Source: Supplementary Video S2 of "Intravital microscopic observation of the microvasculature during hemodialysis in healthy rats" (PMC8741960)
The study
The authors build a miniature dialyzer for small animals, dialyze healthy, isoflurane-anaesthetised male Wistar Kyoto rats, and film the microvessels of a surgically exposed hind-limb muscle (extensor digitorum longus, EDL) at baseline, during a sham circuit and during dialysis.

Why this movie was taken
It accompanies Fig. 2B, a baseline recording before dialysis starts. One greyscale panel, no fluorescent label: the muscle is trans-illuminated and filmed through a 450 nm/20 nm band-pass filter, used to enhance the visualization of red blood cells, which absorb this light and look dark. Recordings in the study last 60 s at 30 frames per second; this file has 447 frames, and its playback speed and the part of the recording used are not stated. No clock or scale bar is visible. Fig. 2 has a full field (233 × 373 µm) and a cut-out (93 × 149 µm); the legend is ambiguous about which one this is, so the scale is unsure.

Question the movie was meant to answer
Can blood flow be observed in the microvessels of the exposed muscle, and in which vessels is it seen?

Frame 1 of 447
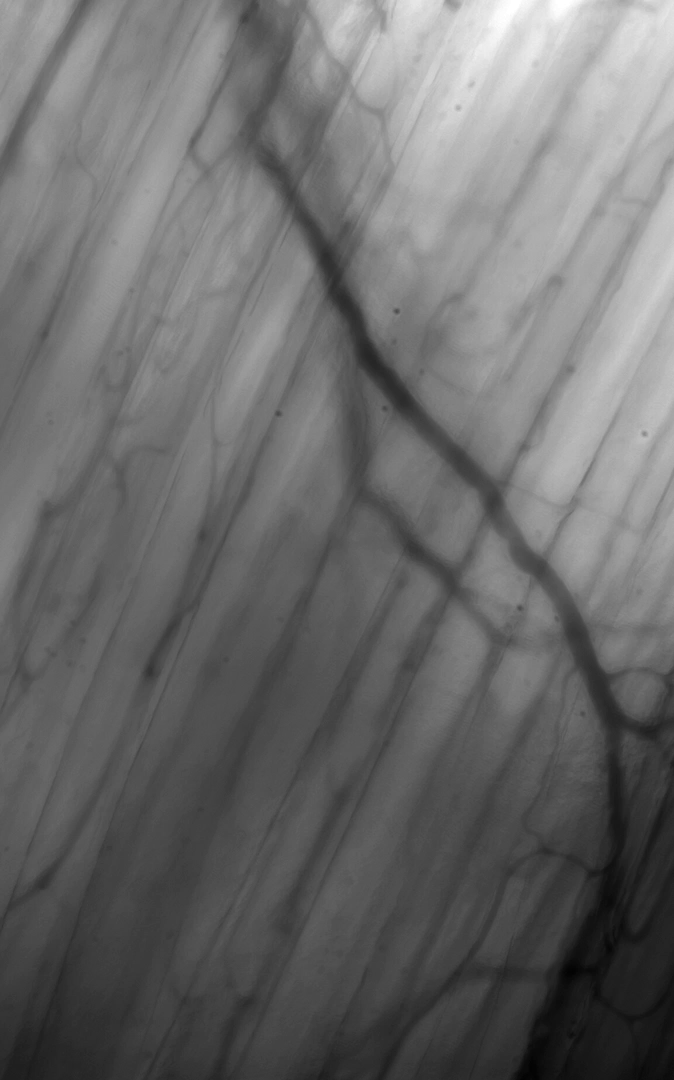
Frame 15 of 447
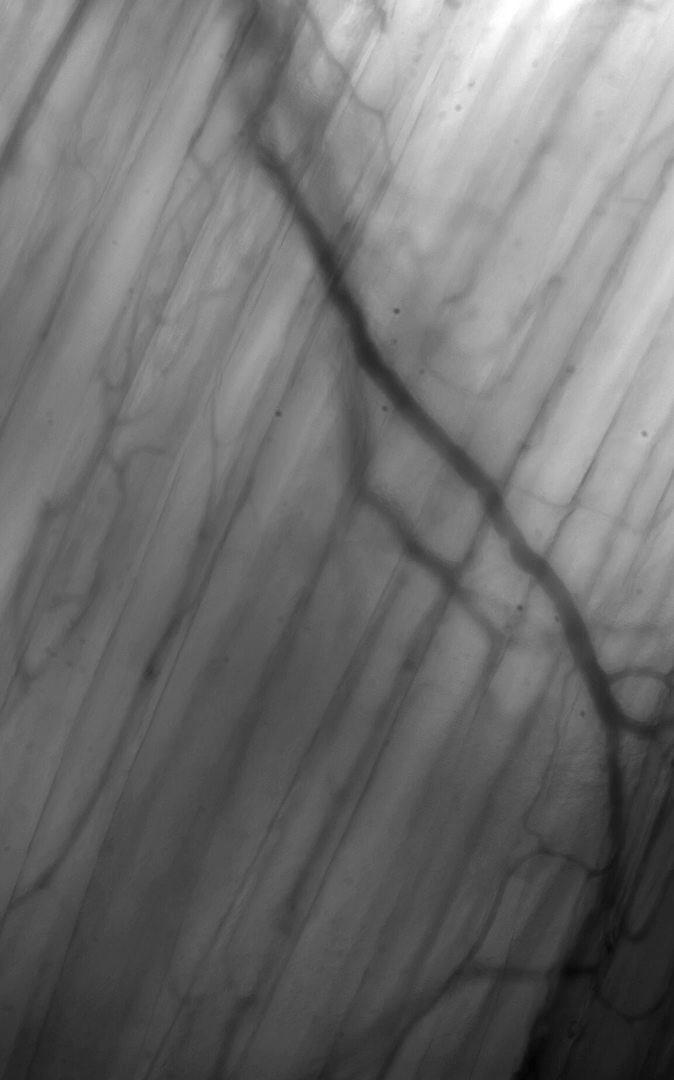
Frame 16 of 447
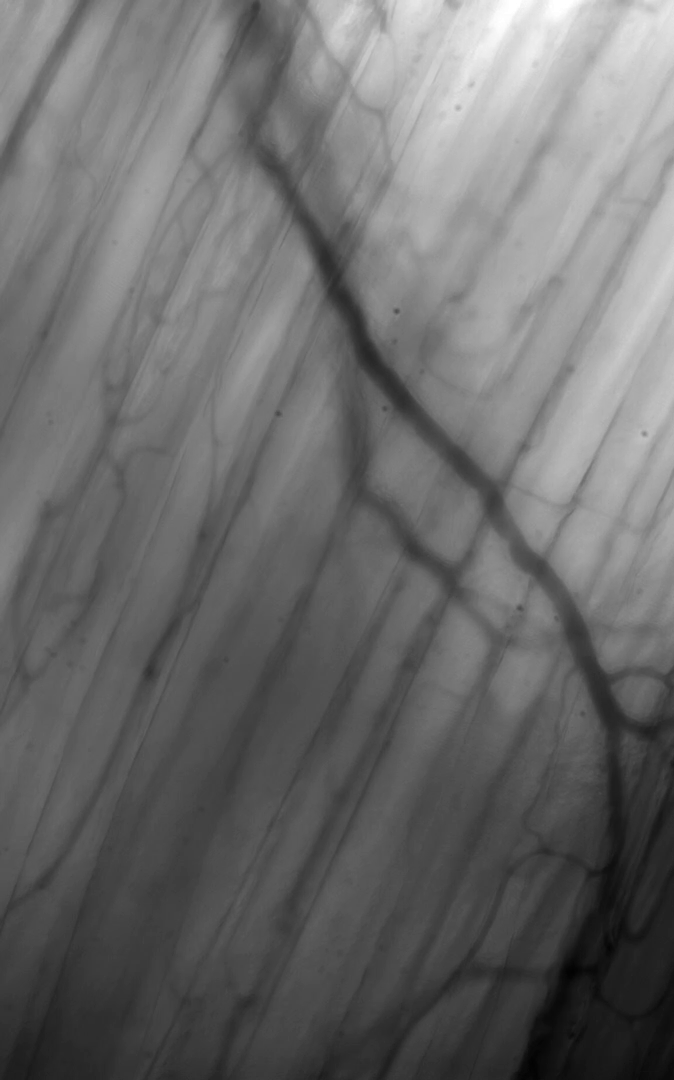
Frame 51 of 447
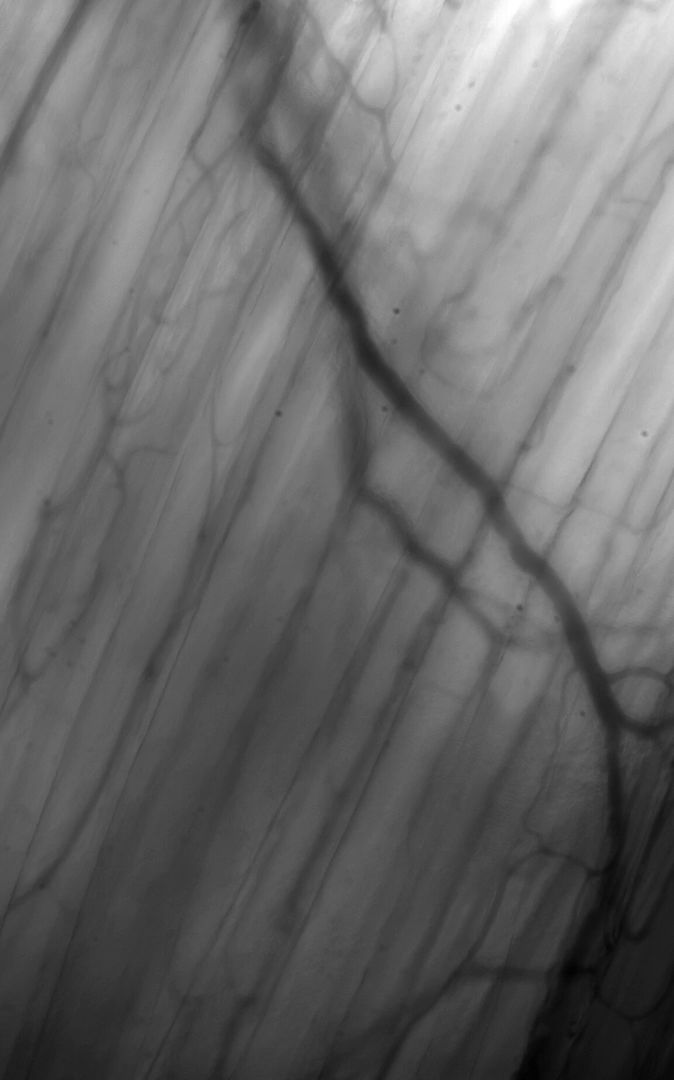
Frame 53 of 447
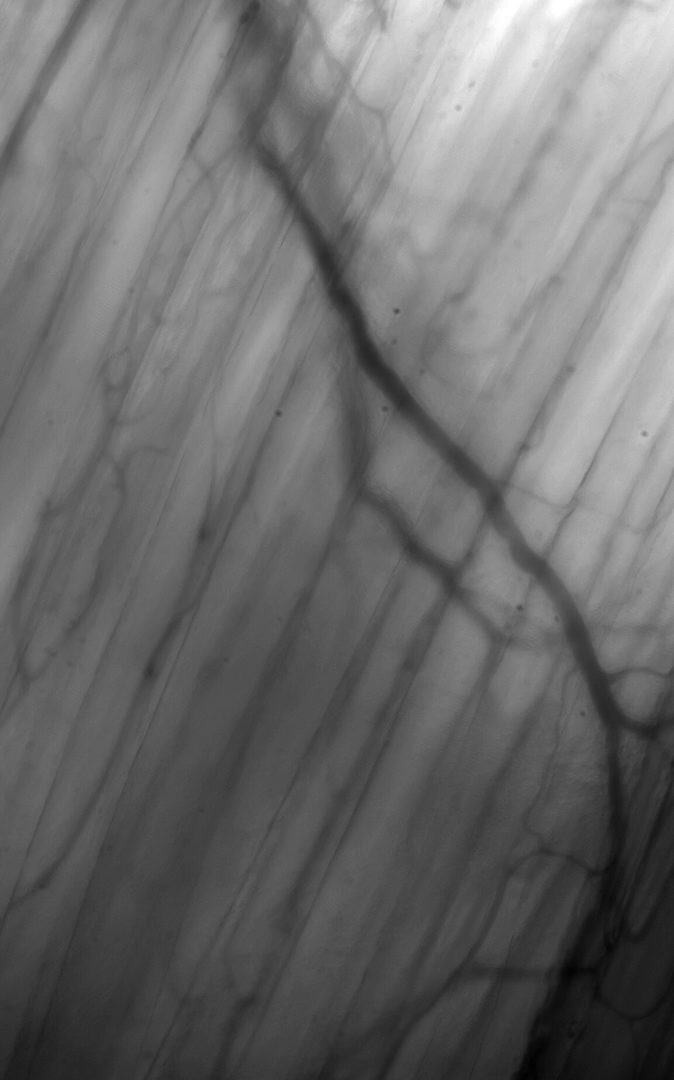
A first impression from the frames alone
Pale slow bodies roll in a venule that seems hardly wider than a leukocyte. The notes track several pale bodies creeping along the venule at about 1-3% of red-cell speed while the dark column streams past. On the larger field the venule is only about 7-9 µm wide, and on the smaller one about 3 µm. A rat leukocyte is generally close to 7 µm or more across, so one rolling here should nearly fill the lumen and hold back the red cells, yet the column keeps running and no dark queue was noted behind the bodies. Either the true scale is larger than both legend readings, or the bodies are smaller than leukocytes (platelets or aggregates, plasma pockets), or they are flattened or lie partly outside the column. In each case either the identity or the scale in the notes must change.

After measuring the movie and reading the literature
Ordinary rolling leukocytes; printed movie scale looks wrong
Pale cells really do creep along the wall of this small vein. The muscle's own stripes suggest the printed scale is half the true size or less, so the vein is roughly 16 µm wide, and white cells rolling there need no special explanation.

Not tested: no cell label, calibration image or EDL sarcomere length was available, so cell identity and exact scale are inferred.

The first reader saw pale bodies creeping along a venule and worried that, at the printed scale, a leukocyte would nearly plug it. The bodies are real, but the worry rests on a scale that the movie itself contradicts.

Straightening the venule and plotting brightness against time shows compact bright tracks near both walls, over much faster red-cell streaks going the same way. Fourteen of fifteen tracks run at 0.7-2.9 px/frame; the other hardly moves and was dropped. A direction-symmetric test gave nine forward and no reverse tracks. Where its lag is resolved, the red-cell column shifts about 80-140 px/frame. The bodies are about 10 px across in a 23-px column, less than half its width. That fraction needs no scale.

For the scale, the muscle supplies a ruler. Fine cross-stripes lie along the fibre axis with a period of 3.41 px, in 51 of 1025 tiles against 6 and 0 in diagonal controls, with no peak at double the period. If they are sarcomeres, the supplement's 93 µm field would make them 0.47 µm long, and the 233 µm reading 1.18 µm. Passive rat tibialis anterior sarcomeres are 2.33-2.51 µm. The same conflict appears in S3, where 233 µm is the stated width; S1 and S4 showed no stripes. With this ruler a pixel is about 0.7 µm, the venule column 16-17 µm, the bodies about 11 x 7 µm and thin vessels about 4-6.5 µm: ordinary sizes.

No hold-up of blood was detected. Brightness beside the bodies shows no queue beyond noise, and red-cell signals cross with the same one-frame lag as controls, though slightly more weakly correlated; that test had no positive control. Twelve of fourteen bodies remove under a quarter of the local absorbance, so red cells still pass beside, above or below them.

One S3 venule shows seven forward tracks and no reverse ones; two other vessels there show none. S4-S6 gave 0, 2 and 0 and are not repeats.

The best explanation is leukocytes rolling in a normal-sized venule, already known in exposed rat muscle, including saline-treated animals. The paper does not report it. Leukocyte-sized platelet aggregates are not excluded. 'The true scale is larger than both legend readings' is supported; smaller bodies and plasma pockets are not. The useful product is a caution: lengths and velocities taken from the printed sizes of S2 or S3 would be too small, about twofold at 233 µm or fivefold at 93 µm.

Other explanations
1. Legend scale right and bodies smaller than leukocytes (platelets or aggregates), about 3%. For: small absolute size at 0.346 or 0.138 µm/px. Against: sarcomeres would be 1.18 or 0.47 µm and thin vessels at most about 3 µm wide.
2. The striation is a half-period optical doubling, so the 233 µm scale would be right, about 5%. For: defocus can double striations. Against: no peak at twice the period in the 17 tiles examined (S2, S3), and vessels and bodies would be implausibly small.
3. Plasma gaps or focus effects, about 2%. Against: gaps would travel at red-cell speed; these bodies move about 30-200 times slower, in one direction, in compact form. One of 15 tracks was such a fixed feature.
4. Leukocyte-sized platelet aggregates or mixed clumps at the larger scale, about 5%. For: no label. Against: fairly uniform size, repeated single bodies. Not excluded.
5. Cells holding back flow. For: slightly weaker correlation and a 1.2-SD upstream darkening. Against: no queue beyond noise, same one-frame lag. A strong hold-up is not seen; a small sub-frame slowing is not excluded.

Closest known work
Nearest: PMC1392236 (opened in part), leukocyte rolling and adhesion in first-order venules of rat spinotrapezius muscle, 13 ± 2 leukocytes/min even in saline-treated rats. Same: rolling in exteriorised rat skeletal muscle of control animals. Differs: muscle, vessel order, histological identification. Left as new: only that it occurs at baseline in this EDL dialysis preparation, in 2 movies, and that the printed scale conflicts with the striations.
PMC4673637 (opened in part): passive rat tibialis anterior sarcomeres 2.33-2.51 µm, soleus 2.19-2.44 µm. Used as the ruler; fixed muscle, not EDL, not in vivo.
PMC3910082 (opened in part): rat EDL thin filaments and rest sarcomere length; passages read gave no numerical EDL value, so not used.
PMC7064932 (opened in part): transilluminated rat EDL, 10x and 20x objectives; passages read do not report leukocytes.
PMC8217830 (opened in part): similar imaging; no help on scale.
PMC10587353 (search abstract only): label-free imaging of rolling leukocytes in human oral mucosa.

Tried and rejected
Matching capillary signals in time between S1 and S2 found no convincing common lag, so I cannot say whether they are the same recording. Striations were not found in S1 or S4. Red-cell velocity by lag correlation is poorly resolved under 1 frame, with several meaningless values, so only a range is given. One near-stationary track was rejected as a wall or focus feature. Slower flow in S4-S6 was noticed but not quantified. The queue and delay test had no positive control. The origin of the wrong scale was not determined.

